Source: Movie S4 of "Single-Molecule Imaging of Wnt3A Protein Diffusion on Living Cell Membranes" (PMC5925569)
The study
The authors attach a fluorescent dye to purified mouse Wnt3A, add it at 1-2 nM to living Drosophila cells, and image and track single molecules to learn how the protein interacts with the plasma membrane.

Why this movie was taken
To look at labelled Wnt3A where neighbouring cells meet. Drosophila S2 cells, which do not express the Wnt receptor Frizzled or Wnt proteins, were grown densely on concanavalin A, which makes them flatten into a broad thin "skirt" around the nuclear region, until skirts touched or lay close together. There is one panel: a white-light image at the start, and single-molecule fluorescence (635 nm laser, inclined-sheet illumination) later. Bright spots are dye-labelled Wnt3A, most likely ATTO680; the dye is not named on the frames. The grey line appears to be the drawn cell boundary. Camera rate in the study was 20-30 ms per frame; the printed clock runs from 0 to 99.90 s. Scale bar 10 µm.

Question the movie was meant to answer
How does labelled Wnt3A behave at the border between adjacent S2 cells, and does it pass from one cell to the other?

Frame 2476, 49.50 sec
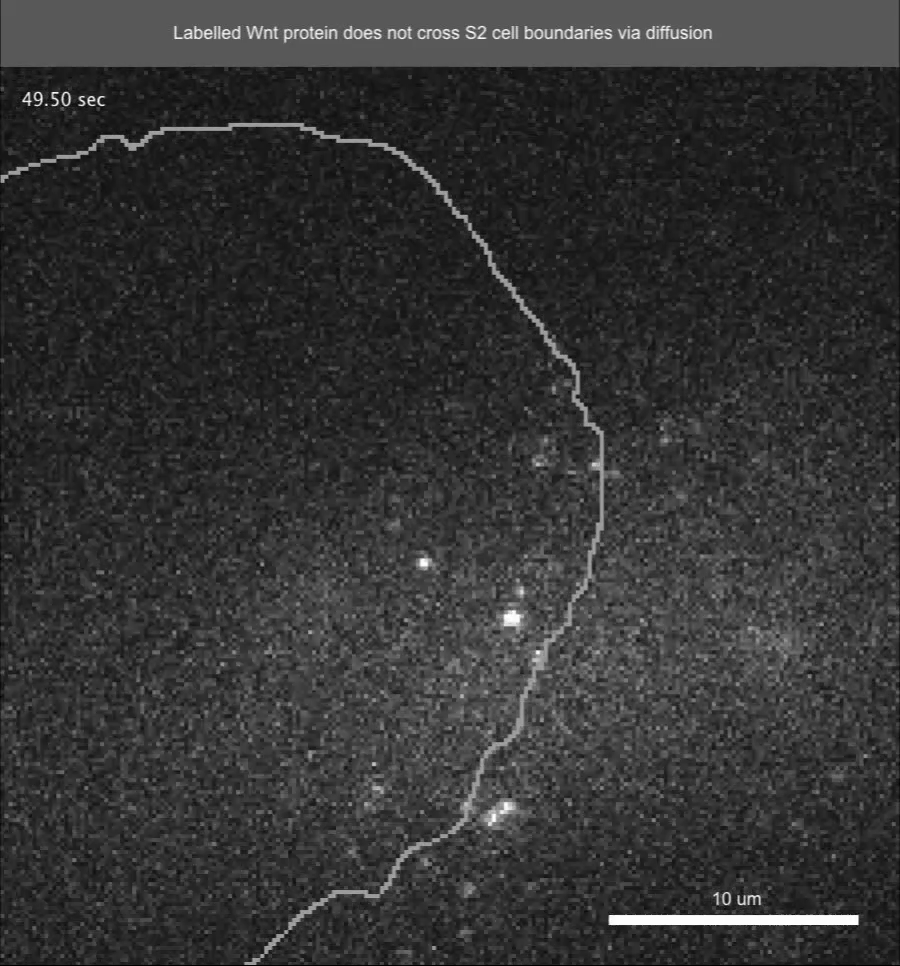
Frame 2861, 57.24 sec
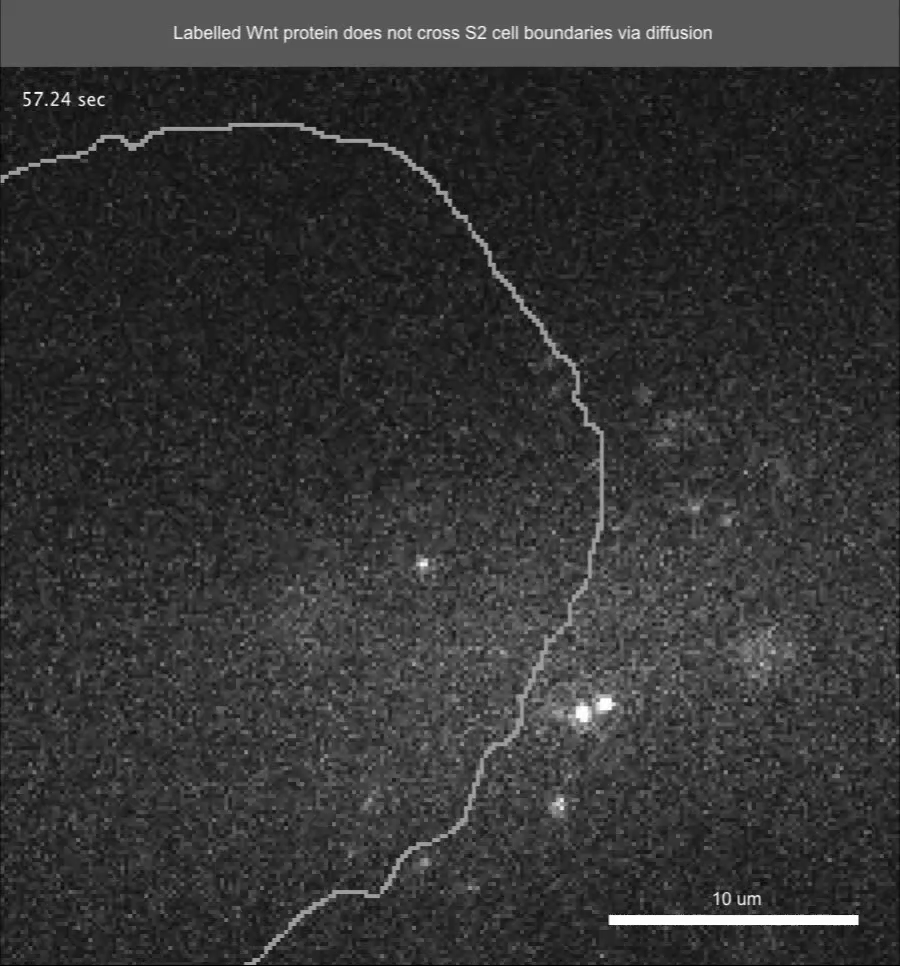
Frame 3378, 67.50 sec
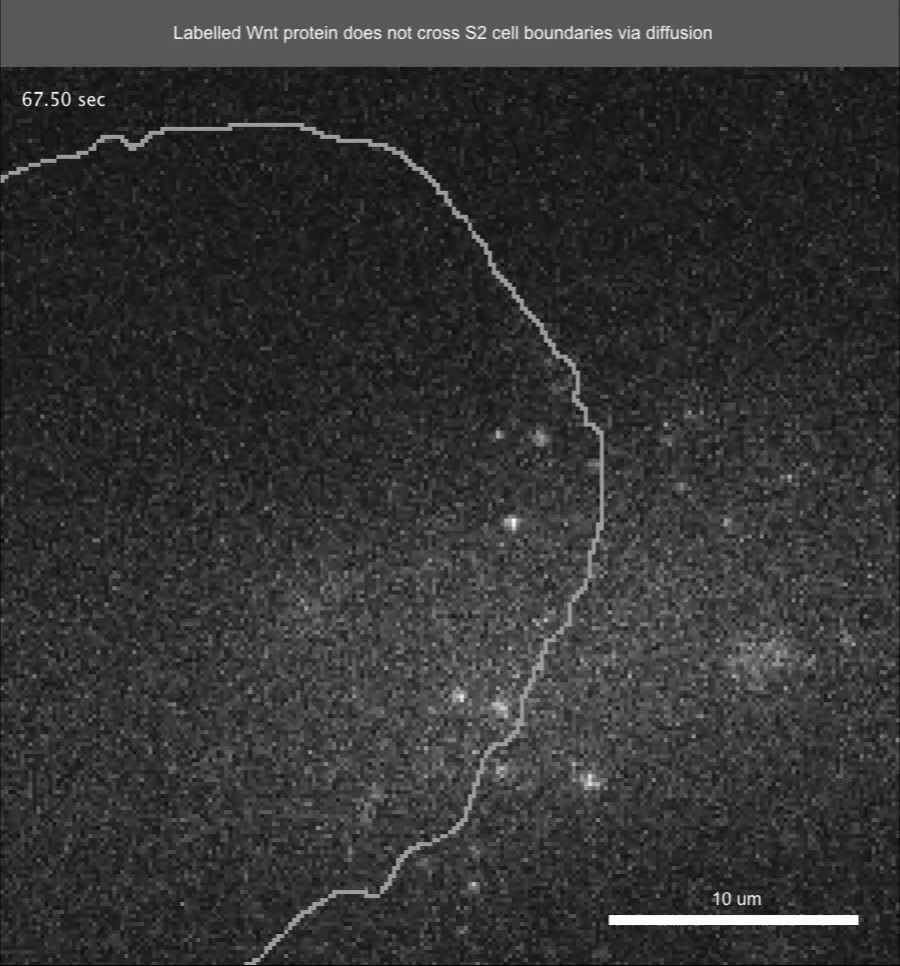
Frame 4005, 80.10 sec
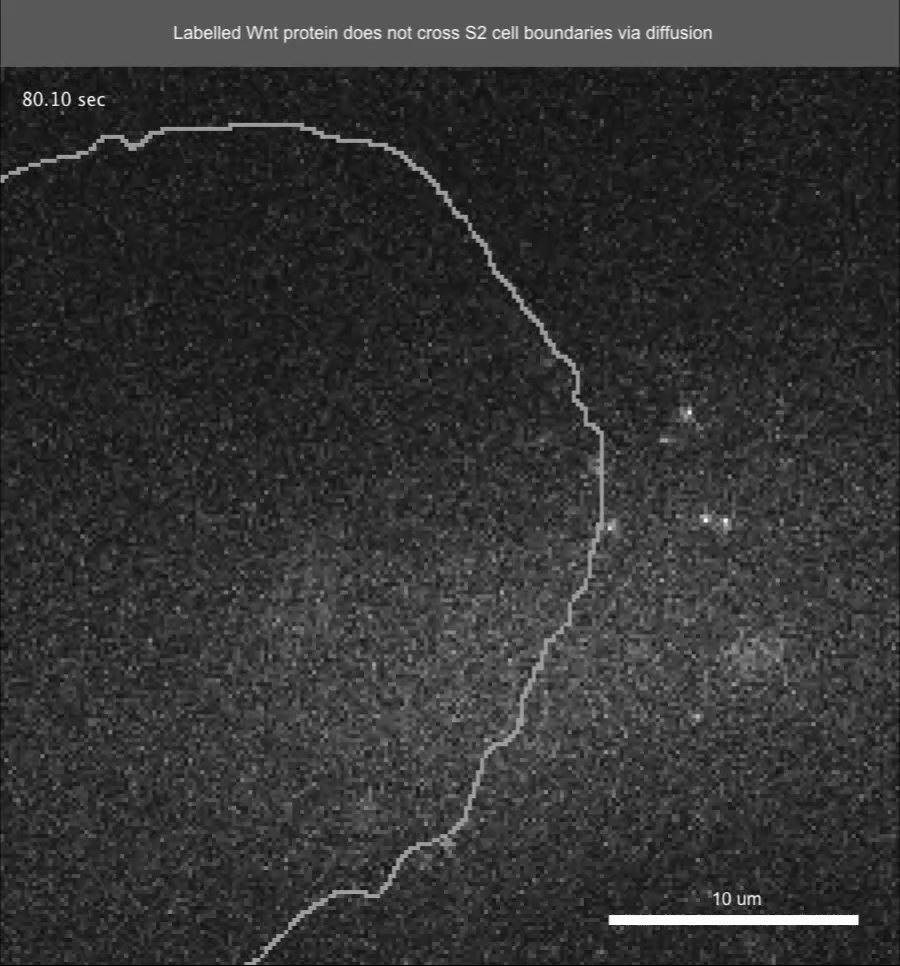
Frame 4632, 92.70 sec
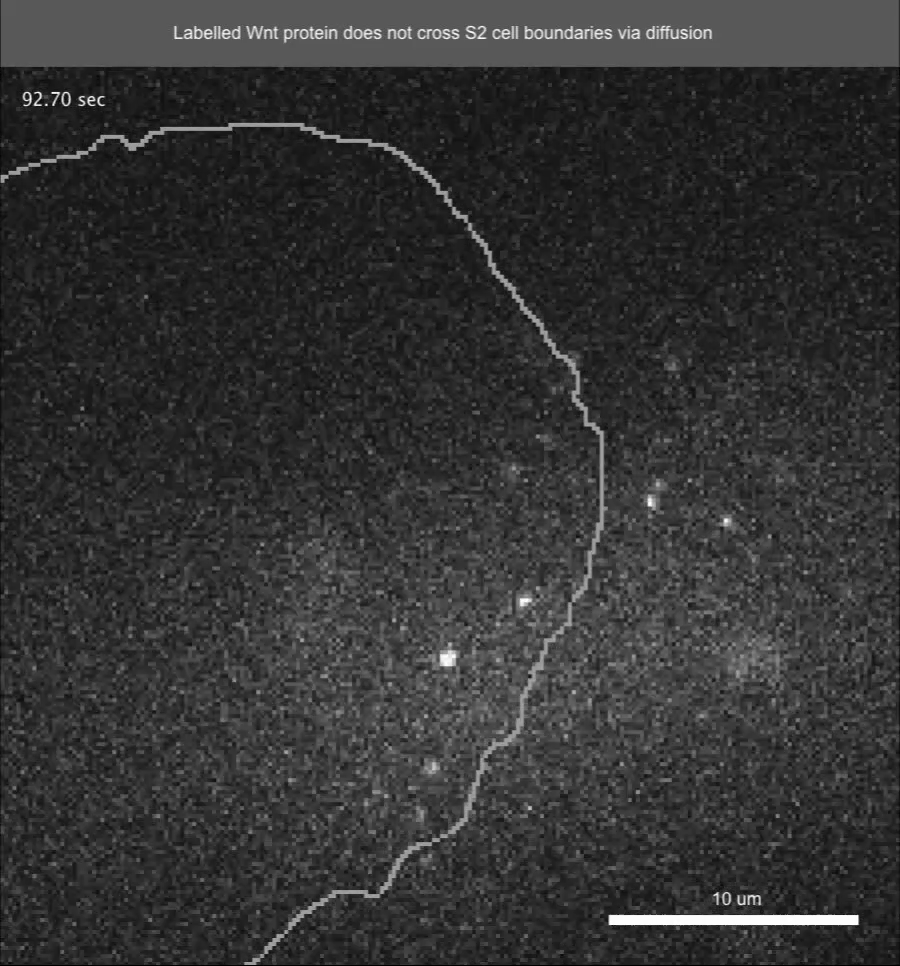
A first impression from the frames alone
The right cell's diffuse patch creeps about 1 µm toward the border while a nearby fixed spot does not move. Seen in frames: the patch centre is steady until about 50 s, shifts roughly 1 µm toward the margin by about 80 s, then largely stops. The durable right-cell spot keeps the same place from the first second to the last, so stage drift is unlikely. The left cell's fainter patch also seems displaced late in the movie, in a different direction, but it is too dim for confidence. Inference: something in the cell moves (organelle cluster, raised membrane or the cell body) at about 0.03 µm/s, while the fixed spot is uncoupled from it, as expected for glass-bound protein or a basal anchor. It also raises the question of whether a boundary traced once, from the starting white-light image, still fits the skirt edge after 50-100 s. The notes describe the patch only as persistent and fading.

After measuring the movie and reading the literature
One blurry glowing patch drifts inside a cell
In one recording, one blurry glowing patch beside an insect cell's nucleus moves about one micrometre towards the neighbouring cell in about 40 seconds while fixed dots stay put, which is most simply a compartment shifting inside the cell and does not tell us whether the cell border moved.

Three things could not be tested: what the patch is, why it moves, and whether the cell margin moved. There are no unlabelled cells, organelle stain or timed closing white-light frame. The one other movie suited to a repeat went against one: 0 of 5 patches in a preparation with heat-killed Wnt moved beyond 0.1 µm in 20 s.

The observation itself holds, for one object. With a bright fixed spot on its edge masked, the right cell's patch wanders by about 0.3 µm until 48 s, travels 1.0 µm leftward by 88 s and stops. Mean speed is 0.025 µm/s. It also makes a 0.45 µm vertical excursion between 41 and 60 s. Both edges move together, and template matching gives the same 23 px shift in either time direction. All six usable fixed spots, in both cells, vary by at most 0.07 µm; five other candidates blinked out or were contaminated. Artificial static patches give false drifts of up to 8 px, against 24 seen. The beam centre also creeps left by 13 px, but smoothly from the start and over a far wider profile.

Two details differ from the first reading. The "durable" spot is dark from about 31 to 52 s before returning at the same place; blinking and rebinding cannot be told apart. The left patch both shifts about 0.4 µm and lengthens upward.

A compartment shifting inside the cell fits best, at about 70%. The patch overlies the granular rim of the thick body, and diffuse bodies near the nucleus also occur with heat-killed Wnt and labelled BSA, so they do not depend on active Wnt. Whether the light is natural or swallowed dye is unknown. The speed is ordinary: phagosomes have slow phases and runs up to 0.1 µm/s, although those runs go inward and this movement is outward. A shift of the whole thick body remains possible, at about 18%, since both patches change and Fig. 3b shows the rim structures rearranged at an unknown time.

The reader's concern about the border is not supported by this. An organelle's movement does not report the margin, and molecule activity shows no edge to follow. Separately, the drawn line appears 0.5-1.3 µm outside the visible ridge from the start; unknown alignment makes this only a caution.

The paper, its three figures and supplementary text do not report the patch. The mmc2 movie shows no patch in its field. The finding is real, single and ordinary.

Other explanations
(a) Whole thick body or skirt of the right cell shifts: about 18%. For: both patches change late in the movie; Fig. 3b, a white-light view of evidently the same cells at an unknown time, shows the rim granules and the hooked structure differently arranged (by eye). Against: the right patch makes its own reversal and 0.45 µm vertical jump. Not tested: needs a closing white-light frame.
(b) Raised membrane fold carrying labelled protein: about 6%. Against: steady compact size; diffuse patches also with heat-killed Wnt, which gives no membrane diffusers according to the paper.
(c) Stage drift: excluded by 6 of 6 usable fixed spots, at most 0.07 µm.
(d) Uneven bleaching, beam drift or the bright fixed spot on the patch edge (796,565): about 3%. The spot did bias early fits and was masked; beam drift is real but too broad and wrongly timed.
(e) Two overlapping bodies exchanging brightness: about 3%; continuous kymograph band and template correlation at least 0.96 argue against.
Margin movement itself: cannot tell. A crude molecule-activity profile across the line shows no clear edge in any third of the movie.

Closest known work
Nearest opened: PMC9512794 (passages): phagosomes in mammalian immune cells, 42 tracked in 24 cells; about 30% move only slowly, others run at up to 0.1 µm/s. Same: body of about 1 µm, intermittent, similar speed. Differs: known cargo, mammalian cells, runs towards the nucleus; here identity unknown and movement is outward.
PMC8394768 (passages): endosomes in living cells split into slow and fast tracks, some switching. Same: intermittent motion. Differs: many tracks, identified organelle.
PMC9452499 (abstract only): lysosomes move both ways on microtubules, so outward movement is also known.
PMC3972680 (abstract only): phagosomes imaged in Drosophila blood cells.
PMC5925569 (source, opened): does not report it.
Left as new: nothing general; only that this one recording contains such an event.

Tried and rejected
Stage drift (fixed spots). Contamination by the bright spot on the patch (masked or painted out; shift remains). Beam drift (real, 13 px, too broad and wrongly timed). Fit bias (injection control). Shape change (edges and template). My earlier reading that one heat-killed-Wnt patch moved 0.3 µm: withdrawn, because its fit width was unstable and template matching gives no move. Left patch as a pure shape change: softened, it is also displaced. Margin motion from molecule activity (uninformative). Numerical registration of Fig. 3b (file not in the sandbox).

